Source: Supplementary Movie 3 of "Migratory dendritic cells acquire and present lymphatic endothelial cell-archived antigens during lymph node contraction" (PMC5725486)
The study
Earlier work showed that lymphatic endothelial cells (LECs) in mouse lymph nodes hold on to vaccine and viral antigens for weeks. The authors ask whether and how dendritic cells handle this stored antigen, using knockout mice, bone marrow chimeras, T-cell assays and imaging.

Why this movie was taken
It is a close-up from multi-photon imaging of an explanted popliteal lymph node kept at 35.5–37 °C. Mice expressing tdTomato under the Prox1 promoter (LECs, red) were immunised 12 days earlier with ovalbumin labelled with Alexa Fluor 488 (antigen, green) plus poly(I:C) and anti-CD40. One day before imaging, bone marrow-derived dendritic cells from an actin-CFP mouse (blue) were injected into the footpad. Colours were linearly unmixed. Single panel; stacks of 39–42 planes, 3 µm apart, about one per minute; printed clock 00:00 to 30:52 (min:s). The scale bar is unlabelled here; it is 15 µm in the related figure stills.

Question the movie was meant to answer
Where are the dendritic cells and the labelled antigen relative to the LECs, and does this change over about 30 min?

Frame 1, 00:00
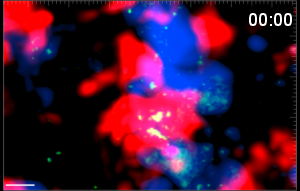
Lymphatic endothelial cells line the sinuses through which lymph, antigen and migrating dendritic cells enter a lymph node, and earlier work showed that they also archive antigen for weeks after immunisation. In related work they kept high antigen levels for three weeks, while other lymph-node cell types lost most of theirs by day 14 (PMC11661310). The ovalbumin here was given 12 days ago but the CFP dendritic cells only one day ago, so any labelled antigen inside them was probably acquired after transfer, either from the endothelium or from another residual store.

Antigen is still present in this node. Its largest, brightest clumps overlie the central Prox1-tdTomato endothelium, but just where weaker CFP also crosses it; endothelium free of CFP shows almost no antigen. The clumps may therefore sit in endothelial cells, in dendritic cells above or below them, or at the contact, and incomplete unmixing of Alexa 488 could add some of the CFP around them. A bright CFP mass presses on the endothelium from above, and a bright antigen spot lies where its blunt end meets the endothelium. The dendritic cell below and another at the flank carry dense fine puncta, so some cells may already hold antigen. A few puncta lie away from both labels, perhaps in unlabelled macrophages or outside cells.

Overlap in this deep projected stack cannot separate contact or uptake from cells lying above one another, and one frame cannot show transfer.

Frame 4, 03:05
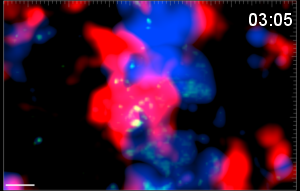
The endothelium uncovers part of the stored antigen rather than dendritic cells visibly advancing on it. Beside the largest clumps, a narrow gap in the Prox1-tdTomato cell opens into a wedge by 03:05, but CFP already lay almost everywhere that the gap exposes and hardly brightens. Over the lower clump tdTomato falls by about half while CFP stays level. The endothelial edge may be retracting or folding, or the cells may be shifting in depth, so this is not evidence of a probing protrusion or of antigen crossing the contact.

The lower dendritic cell's dense ovalbumin cloud loses about two thirds of its signal by 02:03, and puncta over the endothelium thin out too. Degradation is unlikely to be that fast, so the cell probably moves partly out of the imaged depth, with bleaching possible. The flank cell dims less and keeps its dense puncta, consistent with antigen it already holds.

Higher up, a bright spot at the end of the upper CFP mass lies between endothelial parts, then antigen appears over their edge, and finally a spot lies over CFP. One-minute sampling cannot show that this is one particle, so it is not evidence of transfer. Much of the field shifts together, so tissue drift explains part of the movement.

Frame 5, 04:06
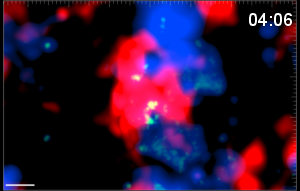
The endothelium withdraws further from the lower antigen clump, so part of the stored ovalbumin changes apparent owner without a visible dendritic advance. At 03:05 the clump mostly overlapped Prox1-tdTomato. By 04:06 its brightest part has little tdTomato overlap, but the CFP over it is as strong as before, so the CFP-positive cell was already there. The upper clump and a short chain of puncta remain over the endothelium. The two clumps stay 7–9 µm apart and both shift with the tissue, so the antigen itself barely moved between them; the endothelial boundary changed around it. In the same minute the whole field jumps about 7 µm sideways and loses about a quarter of its tdTomato area, so a change in depth probably explains much of this. Endothelial retraction, or a dendritic cell wrapping antigen held at the endothelial surface, remains possible.

At the end of the upper CFP mass, a bright spot is back at the endothelial border, which weakens any reading of one-way uptake there. Fine puncta over the endothelium look sparser and a brighter spot appears nearby, perhaps from vesicles clustering or a focus shift.

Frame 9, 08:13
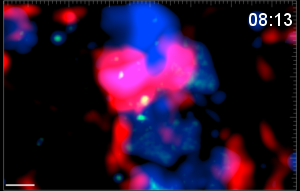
The upper dendritic cell pushes an arm along the endothelium. A bright CFP-positive arm, continuous with that cell, advances about 10–13 µm relative to the antigen clumps between 04:06 and 08:13 and comes to overlap the upper Prox1-tdTomato lobe, together with another antigen spot. About 3 µm per minute fits an actin-driven protrusion sliding over, under or between endothelial cells, although a change in depth could add to it.

At the lower border the stored antigen ends up divided. At 05:08 the clumps ring a small gap in the tdTomato area where CFP shows through. The tdTomato area then opens from its flank side, leaving the lower dendritic cell exposed. By 08:13 one compact clump remains over the endothelial edge, while the other, about 9 µm away, lies over CFP with no visible tdTomato. CFP already covered both clumps and does not strengthen there, so the division comes from endothelium retracting or changing depth, not from a dendritic cell seen reaching new antigen. Engulfment of endothelial fragments would also fit, but handover remains unproven. Peripheral tdTomato shapes change too, so a focal shift probably contributes.

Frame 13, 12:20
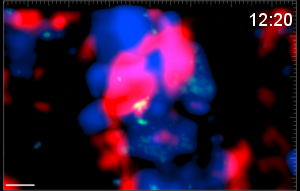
The dendritic cells now seem to thread through the endothelium rather than only lie against it. The Prox1-tdTomato mass splits into two lobes by 10:17 and the cleft then reaches the lower dendritic cell, while tdTomato bridges its top and leaves a CFP pocket beneath by 12:20. CFP was already present almost everywhere the cleft opens, at about the same strength, so the opening shows endothelium parting over dendritic cells rather than a protrusion driving in. Lymphatic endothelium is normally fairly sessile, so shifting depth probably contributes.

The antigen stays divided: one clump at the endothelial edge, the other over the lower dendritic cell, their spacing little changed. Continued handover is therefore not evident. The endothelial clump becomes ragged at 11:19 and elongated at 12:20, perhaps an aggregate loosening, although nearby puncta also sharpen at 11:19.

Two CFP bodies with little visible antigen now abut the left endothelium. The upper one is the tip of the upper dendritic cell's arm, which emerges several micrometres beyond the endothelial edge at 12:20. The lower one is separate; it is small at 11:19 and much larger a minute later, so it may be an arriving cell or one entering the imaged depth.

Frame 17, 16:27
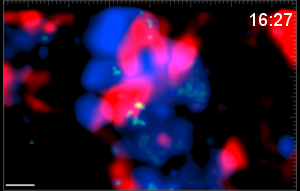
The dendritic cells and endothelium keep interleaving, but the gaps between endothelial lobes prove reversible. Prox1-tdTomato withdraws from the dendritic arm at 13:22, exposing CFP that already ran from the central cleft to the arm's tip, and by 14:24 the endothelial mass appears in three pieces. By 16:27 the upper piece reaches down around a CFP pocket and meets the lower-left lobe again. This favours dendritic processes and endothelial folds sliding past each other, or shifting depth, over endothelial fragments being cut off, and so weakens the earlier fragment-engulfment idea.

Antigen becomes visible over CFP alone in this arm mainly because its endothelial cover goes. A spot overlying both labels at 12:20 is replaced within about 2 µm by one over CFP alone at 13:22, and a larger cluster lies near there by 15:26–16:27. Vesicles already in the arm may be clustering; handover is not needed to explain this, and these may be different particles.

At the lower border the endothelial clump persists, while antigen over the dendritic cell becomes more branched and puncta span the gap by 16:27. The separate lower-left body stays against the endothelium and overlaps it more, suggesting sustained contact.

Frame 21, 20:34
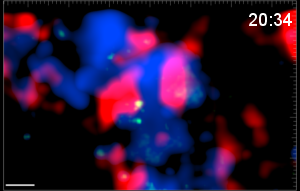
A dendritic cell now seems to leave the central endothelium for another Prox1-tdTomato structure, so the sustained contact I suggested for the lower-left body was temporary. That body and the tip of the upper cell's arm merge in outline by 18:31, and at 19:32 a process about 20 µm long reaches the peripheral endothelium. By 20:34 a thick body about 40 µm long spans that route and the left edge of the central endothelium is bare. This fits rapid amoeboid crawling, although a second cell entering the imaged depth could contribute.

Nearby, an antigen spot moves with a small CFP body from the peripheral endothelium until a thin neck joins it to the large upper dendritic cell. Their shared movement is good evidence that dendritic cells carry antigen, but not of where they acquired it. The cluster over the arm instead stays behind, near the upper cell's border.

The endothelial lobes part again over the central CFP. The paired clumps there keep roughly the same spacing, the dendritic-side one becoming more compact. The endothelial-side clump loses much of its tdTomato cover at 18:31 and regains it a minute later, so cover alone does not show handover, and continued handover is still not evident.

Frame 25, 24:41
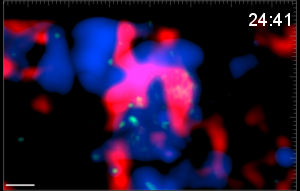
The crawling dendritic cell stops elongating and rounds up by 22:38, then by 24:41 it stands as a wedge between the peripheral endothelium and the upper dendritic cell. This fits an amoeboid cell contracting and extending a new front. The antigen-bearing CFP body separates from the upper cell at 23:39, then appears as this wedge's tip, its spot hardly moving. That weakens my earlier assignment: the body may have belonged to the crawling cell all along, or be a separate body that each cell touches. Dendritic-to-dendritic transfer is possible but unproven.

The central endothelium closes again: its upper piece reaches down at 23:39 and joins both lobes by 24:41, leaving a dendritic pocket beneath. As the right lobe widens, its tdTomato covers nearly all of the flank's dense puncta at 24:41, against about a fifth at 22:38, yet CFP underlies them at both times and the puncta neither brighten nor multiply. Uptake by endothelium is unlikely this fast, so shifting overlap probably explains it, and such switches alone cannot show handover in either direction.

The endothelial-side clump dims steadily, while the dendritic-side clump scatters and regathers from one stack to the next, perhaps through vesicle movement or the depth sampled.

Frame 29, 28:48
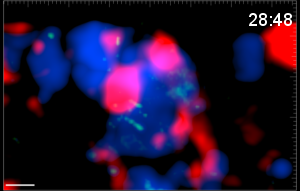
The endothelial cover over the dendritic cells keeps changing at their shared border. From 25:43 the Prox1-tdTomato arch parts again; by 28:48 the left lobe is compact and most of the right lobe's lower part is gone, leaving the flank's dense ovalbumin puncta with almost no tdTomato over them. CFP underlies those puncta in every frame. This reversal supports my earlier reading: the cloud probably stayed in the dendritic cell while endothelium slid across it or changed depth.

At the lower border, the dendritic-side clump stretches into a streak from 26:45, and by 28:48 tdTomato has largely left the endothelial-side antigen too, exposing it over CFP that was already there. Vesicles strung along microtubules or antigen drawn out at the contact could make such streaks, but parallel streaks could also reflect motion during the stack. Handover remains unproven.

The small CFP body holding the antigen spot looks separate from the left crawling cell at first and continuous with it at 28:48, so its owner stays uncertain; the cell itself sends out a short process. On the far right, an antigen-poor dendritic cell elongates, turns and meets the endothelium, but both enlarge together, so tissue entering the imaged depth probably contributes.

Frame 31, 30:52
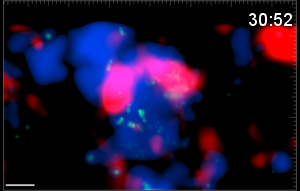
The dendritic cells end the movie still interleaved with the endothelium, and the labelled antigen remains concentrated around their shared borders. The Prox1-tdTomato lobes rejoin as an arch by 29:50, with a limb down the right flank; by 30:52 that limb is gone and the right lobe has broadened. It again covers nearly all the dense ovalbumin puncta there, while CFP still underlies them. Such repeated switching favours sliding or depth changes over back-and-forth transfer. Small CFP knobs remain beside this lobe, probably probing protrusions.

At the lower border, the streaks break into compact clumps mainly over CFP, with little bright antigen left under the adjacent endothelial lobe. A faint tdTomato patch overlaps some of it, perhaps an engulfed endothelial fragment or a fold at another depth. This looks like net handover, but CFP covered these clumps from the start. Across the field, visible tdTomato area has fallen by about 60% since 00:00 and antigen signal to about a third, while CFP area is little changed. Loss of endothelial signal, through movement in depth, retraction or bleaching, can therefore produce the same shift.

The left cell loses its lower process, and the antigen spot lies in a separate-looking CFP body, so its owner remains uncertain.

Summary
Lymphatic endothelial cells line lymph node sinuses and archive antigen, which migrating dendritic cells can reach by pressing and probing against them. At 00:00, twelve days after immunisation, the largest ovalbumin clumps overlie Prox1-tdTomato endothelium and CFP together, while nearby dendritic cells carry finer puncta that fade markedly by 02:03. From 00:00 to 08:13 the endothelium withdraws from the lower clump while CFP over it stays level, and from 04:06 to 08:13 the upper dendritic cell extends an arm 10–13 µm along the endothelium; its tip emerges at the far side by 12:20. From 10:17 the endothelial mass repeatedly parts and rejoins over CFP that is already there. This suggests dendritic processes and endothelial folds sliding past each other, although shifting depth and drift contribute. Around 18:31–20:34 a dendritic cell appears to crawl to a peripheral endothelial structure, then rounds up by 22:38. From 26:45 the lower antigen stretches and rearranges, and by 30:52 its bright clumps lie mainly over CFP alone. The flank's dense puncta gain and lose endothelial cover while staying over CFP. The close association lasts throughout, but its borders keep changing.

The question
The movie answers the question partly. Location is reasonably clear in projection: dendritic cells lie against and between endothelial cells, and the brightest antigen lies near their shared border. Nearly all antigen lies over CFP in every frame, with or without tdTomato; endothelium free of CFP shows almost none. In a companion movie antigen does lie on endothelium away from dendritic cells, so here it may already be in or on dendritic cells, but incomplete unmixing or autofluorescence could add CFP around it. The arrangement changes: the lower clumps mostly overlie endothelium at 00:00, are divided by 08:13–16:27, and lie mainly over CFP alone at 30:52. That is loss of endothelial overlap, not a gain of CFP. Visible tdTomato area falls by about 60% and antigen signal to about a third over the movie, while CFP area holds, so depth change, retraction or bleaching could explain it. The flank puncta, almost all under tdTomato at 24:41 and 30:52 but not at 28:48, show the same ambiguity. Handover during these 30 minutes is neither shown nor excluded.

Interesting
A rounded tdTomato patch, about 7–10 µm across, stays over the lower dendritic cell from about 08:13 to the end while nearby borders change. It could be engulfed endothelial material, but it is large for a fragment and may be an endothelial process at another depth. I am fairly confident that the association persists, but not that the patch is internal. Single-plane sections with a membrane and lysosome marker would test this.

Dense fine puncta lie mostly over dimmer CFP areas, while the brightest dendritic bodies carry little antigen. The dim cells might have acquired more, be stressed, or be host phagocytes that ate transferred cells or are autofluorescent. The pattern is fairly clear, the cause is not, and depth or unmixing could contribute. Imaging an immunised node without CFP cells would test the unmixing; sorting by CFP and host markers, then measuring ovalbumin and viability, would identify the cells.

A small antigen-bearing CFP body, about 4–7 µm across, stays near the lower peripheral endothelium from about 08:13 to 30:52. tdTomato overlaps it only in some frames and leaves it clear at 17:29 and 29:50, so it is more likely an adherent fragment, process or small cell than material taken up by endothelium. My confidence is low; correlative electron microscopy could decide.

